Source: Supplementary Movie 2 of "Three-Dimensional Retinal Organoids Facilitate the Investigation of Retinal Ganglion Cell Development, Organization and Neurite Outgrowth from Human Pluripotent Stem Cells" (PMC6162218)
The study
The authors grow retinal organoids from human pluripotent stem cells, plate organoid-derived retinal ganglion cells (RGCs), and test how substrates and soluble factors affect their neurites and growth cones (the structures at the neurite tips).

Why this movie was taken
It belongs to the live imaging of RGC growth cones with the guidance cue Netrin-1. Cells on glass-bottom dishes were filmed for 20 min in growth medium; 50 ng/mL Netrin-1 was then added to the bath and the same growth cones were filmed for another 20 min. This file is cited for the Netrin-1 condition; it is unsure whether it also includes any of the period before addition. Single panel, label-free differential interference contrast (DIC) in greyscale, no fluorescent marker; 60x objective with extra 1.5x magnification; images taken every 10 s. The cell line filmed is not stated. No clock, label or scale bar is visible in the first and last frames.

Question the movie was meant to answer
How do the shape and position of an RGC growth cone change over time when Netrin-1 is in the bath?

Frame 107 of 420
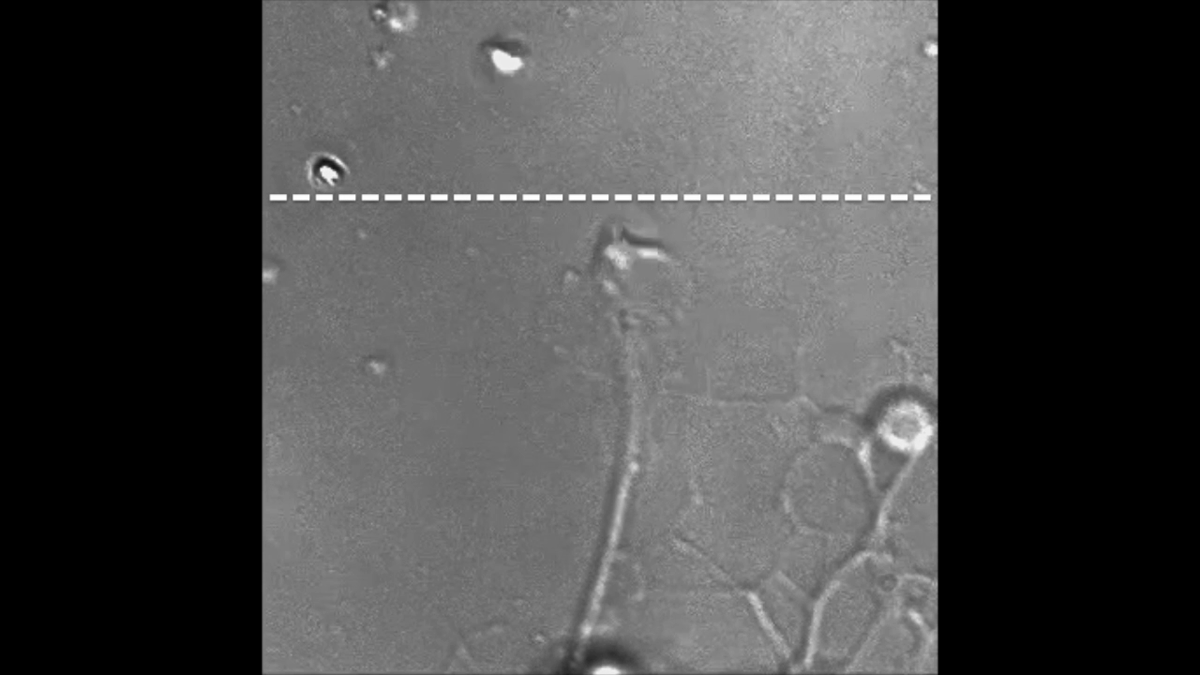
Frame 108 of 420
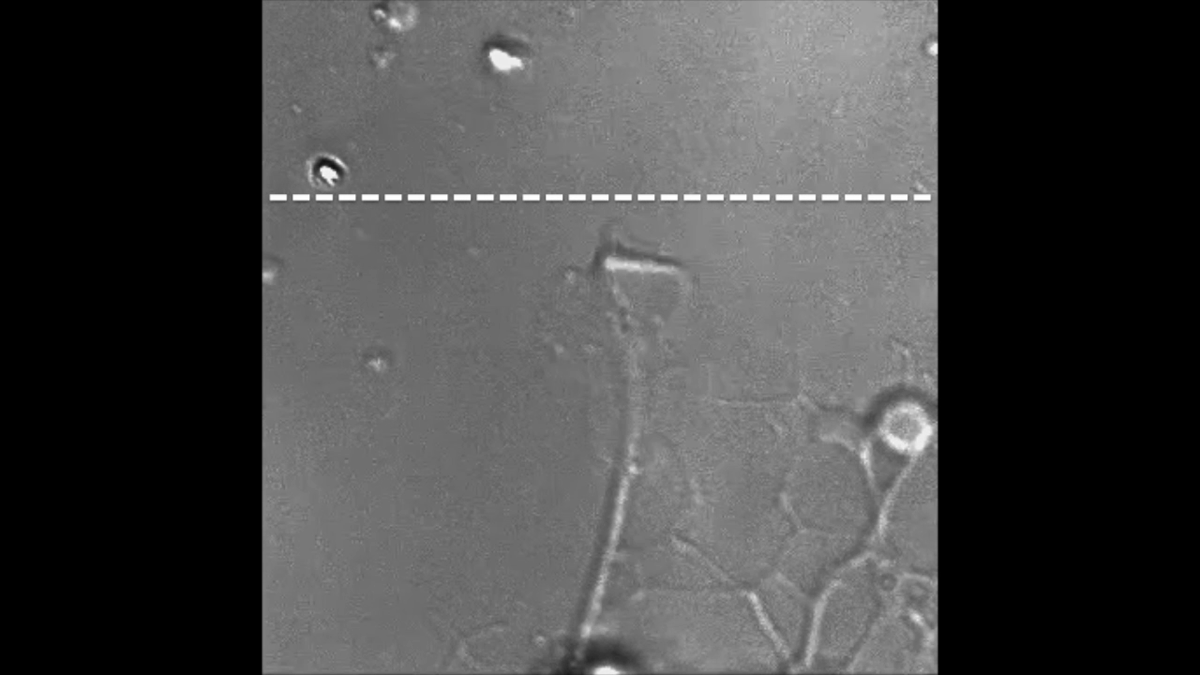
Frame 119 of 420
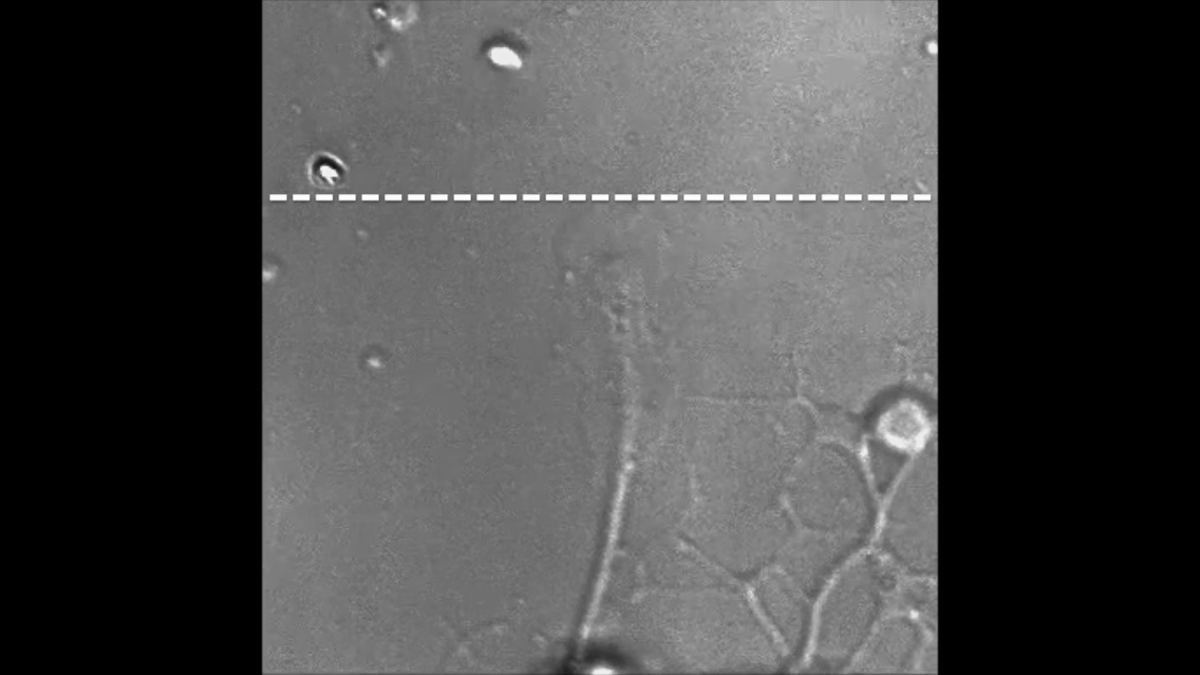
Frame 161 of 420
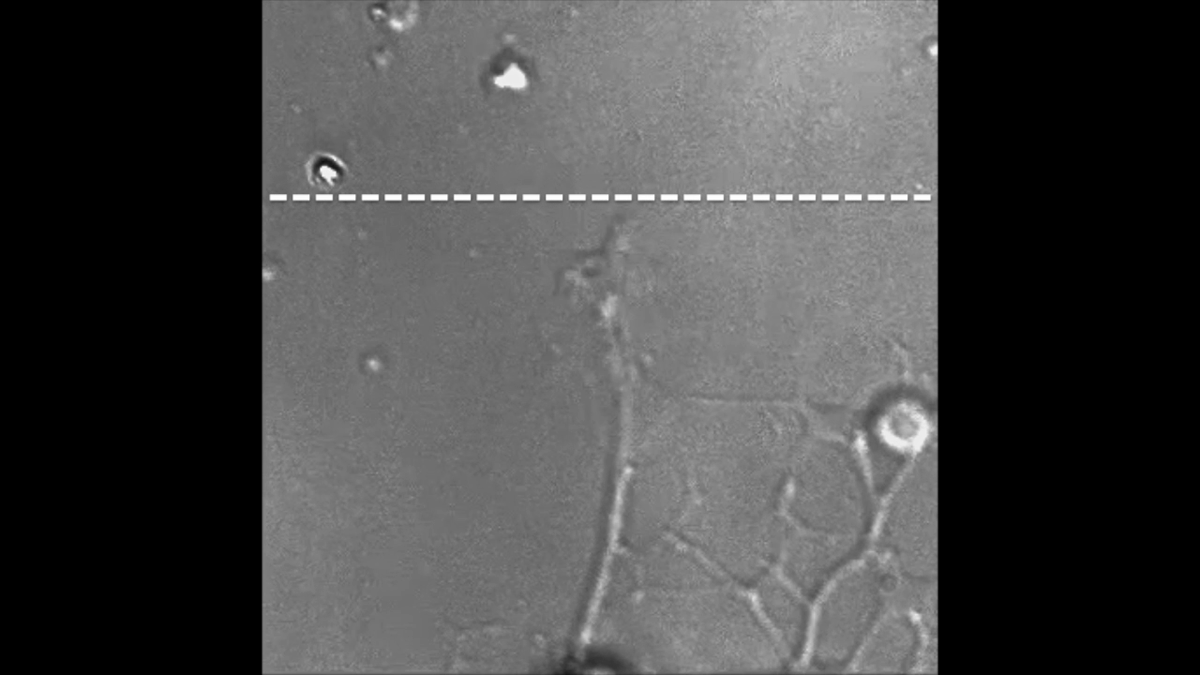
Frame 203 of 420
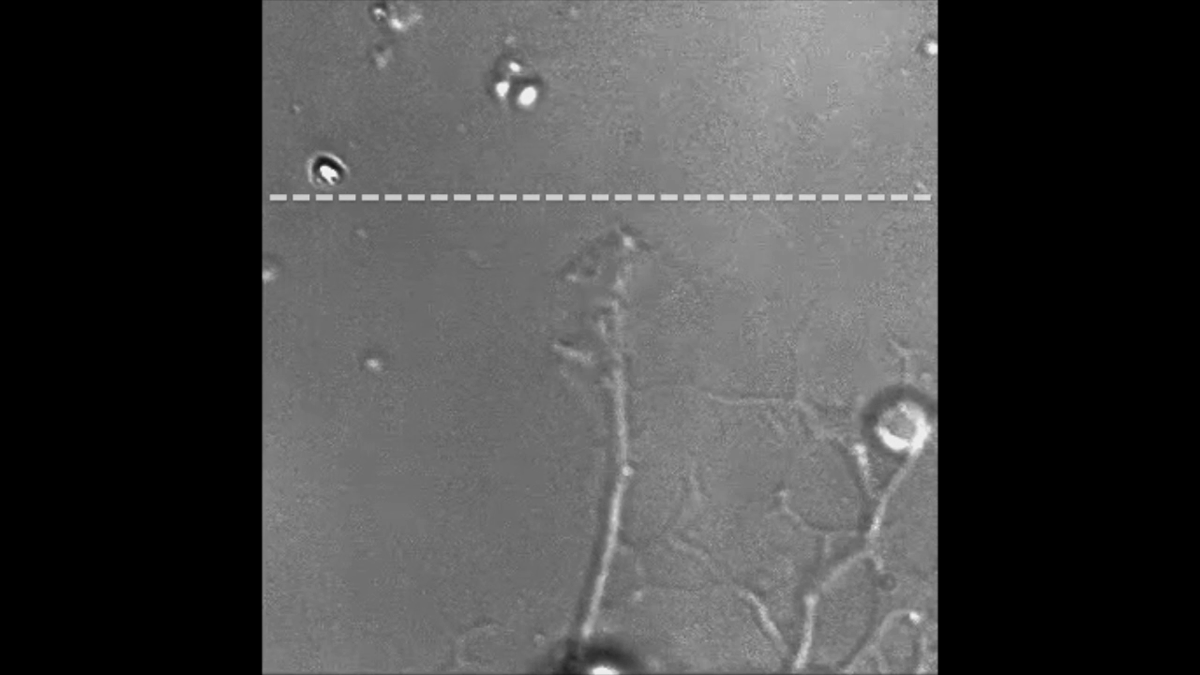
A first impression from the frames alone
Folds sweep nearly to the granular centre before Netrin-1 but fade near the edge in the later treated footage. Seen: untreated folds rise short of the line and travel inward almost to the granules (about 106-117 and 142-150). Late treated folds rise at or across the line and vanish after a short path (about 384-390 and 411-416). Known: folds on weakly attached lamella are carried by retrograde actin flow, and Netrin-1/DCC can strengthen coupling of flow to adhesions. Inference: better edge adhesion or slower flow would give both shorter paths and a sheet that stays spread. Ruffling would then report the state of the adhesion clutch even without axon advance. A flatter or less well focused view of the folds is a strong alternative.

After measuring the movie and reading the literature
Growth-cone folds cover shorter paths after Netrin-1
In one filmed growth cone, 7 of 9 detected fold episodes spanned a long stretch of the front sheet before Netrin-1, but only 1 of 7 did afterwards and none of the last 4; the cause and the fold speeds could not be settled.

A growth cone's thin front sheet often lifts into folds that are carried back towards its granule-filled centre. The first reader saw these folds run far before Netrin-1 and die near the edge late in treatment, and proposed a tighter grip between actin flow and adhesions. The tests that this mechanism needs, many cones, a vehicle control and actin and adhesion markers, are absent. One that could be attempted here, fold speed, gave no stable answer.

The difference in path length is real in this film. Its two 120-frame blocks are separated by a title card. With one detector for both, fold episodes covering at least 55 pixels were 7 of 9 before and 1 of 7 after; late in treatment, 0 of 4. None of four treated front folds passed y 240, although the granules lay at about 330-340. But two untreated front episodes also faded early. Treated folds at 302-313, 313-320 and 377-379 reached y 285 or beyond, the last starting in mid-sheet. So the statement applies to front folds, not all folds, and the cutoff was chosen after seeing the data. The drawn line also hides where late folds begin.

Speed is unresolved. Selected frame pairs looked alike before and after, but a uniform rerun gave medians of 4 and 2.5 pixels per frame, from 66 and 14 pairs, with some treated pairs still at 6-10. This neither supports nor excludes slower flow.

Imaging changed as well: the treated block is noisier, granule contrast is lower and neighbouring cells look different. Adding the same noise to the untreated frames left 7 of 9 long paths. Strong blur with contrast loss cut this to 2-4 of 6-8. Three late front folds nonetheless reached contrast close to that of earlier ones, so poor visibility is an incomplete but live alternative.

The best reading is ordinary ruffling on a sheet that has moved further forward and lies flatter; neither flatness nor adhesion was measured. Bath Netrin-1 is known to enlarge growth cones within minutes (PMC4970703) and Netrin-1 to slow actin flow through a clutch (PMC6080949, PMC10875621). Spontaneous change is a close rival, since the cone was already altered at frame 301. Movie 1 shows no comparable folds in the sampled frames.

The paper reports motility and forward extension, plotted in Fig 6e; Fig 5 and the supplement add nothing on folds. What remains new is shorter fold paths in one cone: a modest lead.

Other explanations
1) Spontaneous change of ruffling state, medium addition or small sample: for, few related events, mixed path lengths before treatment, cone changed across the cut; against, none of 4 treated front folds goes far. Needs vehicle addition; cannot be run here. About 30%.
2) Focus, illumination or compression hiding low folds: for, noise nearly doubled, granule contrast fell, neighbouring cells look different, and blur 3-4 px with x0.7 contrast cut long paths to 2-4 of 6-8; against, three late folds reach contrast 79-94, and matched noise alone leaves 7 of 9 long. Digital blur is not DIC defocus. About 20%.
3) Slower retrograde flow or stronger edge coupling by Netrin-1/DCC/shootin1: for, such slowing is known, and the uniform speed estimate is lower after treatment (2.5 against 4 px/frame); against, the estimate rests on 14 pairs, is unstable between two methods, and 377-379 and 412-414 move 6-10 px/frame. Fold motion is not actin flow. About 10%, untested.

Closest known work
Nearest: PMC4970703 (opened, passages): bath Netrin-1 expands commissural growth cones and enriches DCC at the periphery within 5 min; same cue and spreading, no fold tracking in the passages read. Left as new: only the shorter fold paths in one human RGC cone.
PMC6080949 (opened, passages): Netrin-1 slows F-actin flow and raises traction in hippocampal growth cones; actin rather than DIC folds.
PMC10875621 (opened, passages): substrate Netrin-1, flow 4.5 to 2.3 µm/min with DCC grip; no folds.
PMC2535565 (opened, passages): nascent focal adhesions slow fast lamellipodial flow in fibroblasts, with ruffling mentioned at new adhesions; no neurons or Netrin-1.
PMC4713067 and PMC11507850 (titles/abstracts only): Rac1 and DRG lamellipodia; review of ruffles.

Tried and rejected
Withdrawn from my first draft: 'about the same speed' (hand-picked pairs, not upheld by the uniform rerun) and '5/7 against 0/4, p 0.045' (it left out inner episodes that the same detector found). Splice and drift: two continuous blocks, ring debris stable to about 0.1 px; another debris region shifts a few px. Frame-difference jumps at 331, 361, 391 look like codec keyframes. Matched noise as the whole cause: rejected. Strong blur plus contrast loss: not rejected. Event-centroid speeds: biased by merging and fading folds. First kymograph script ran out of memory, redone in a check. No micron conversion: pixel size and cropping unverified.

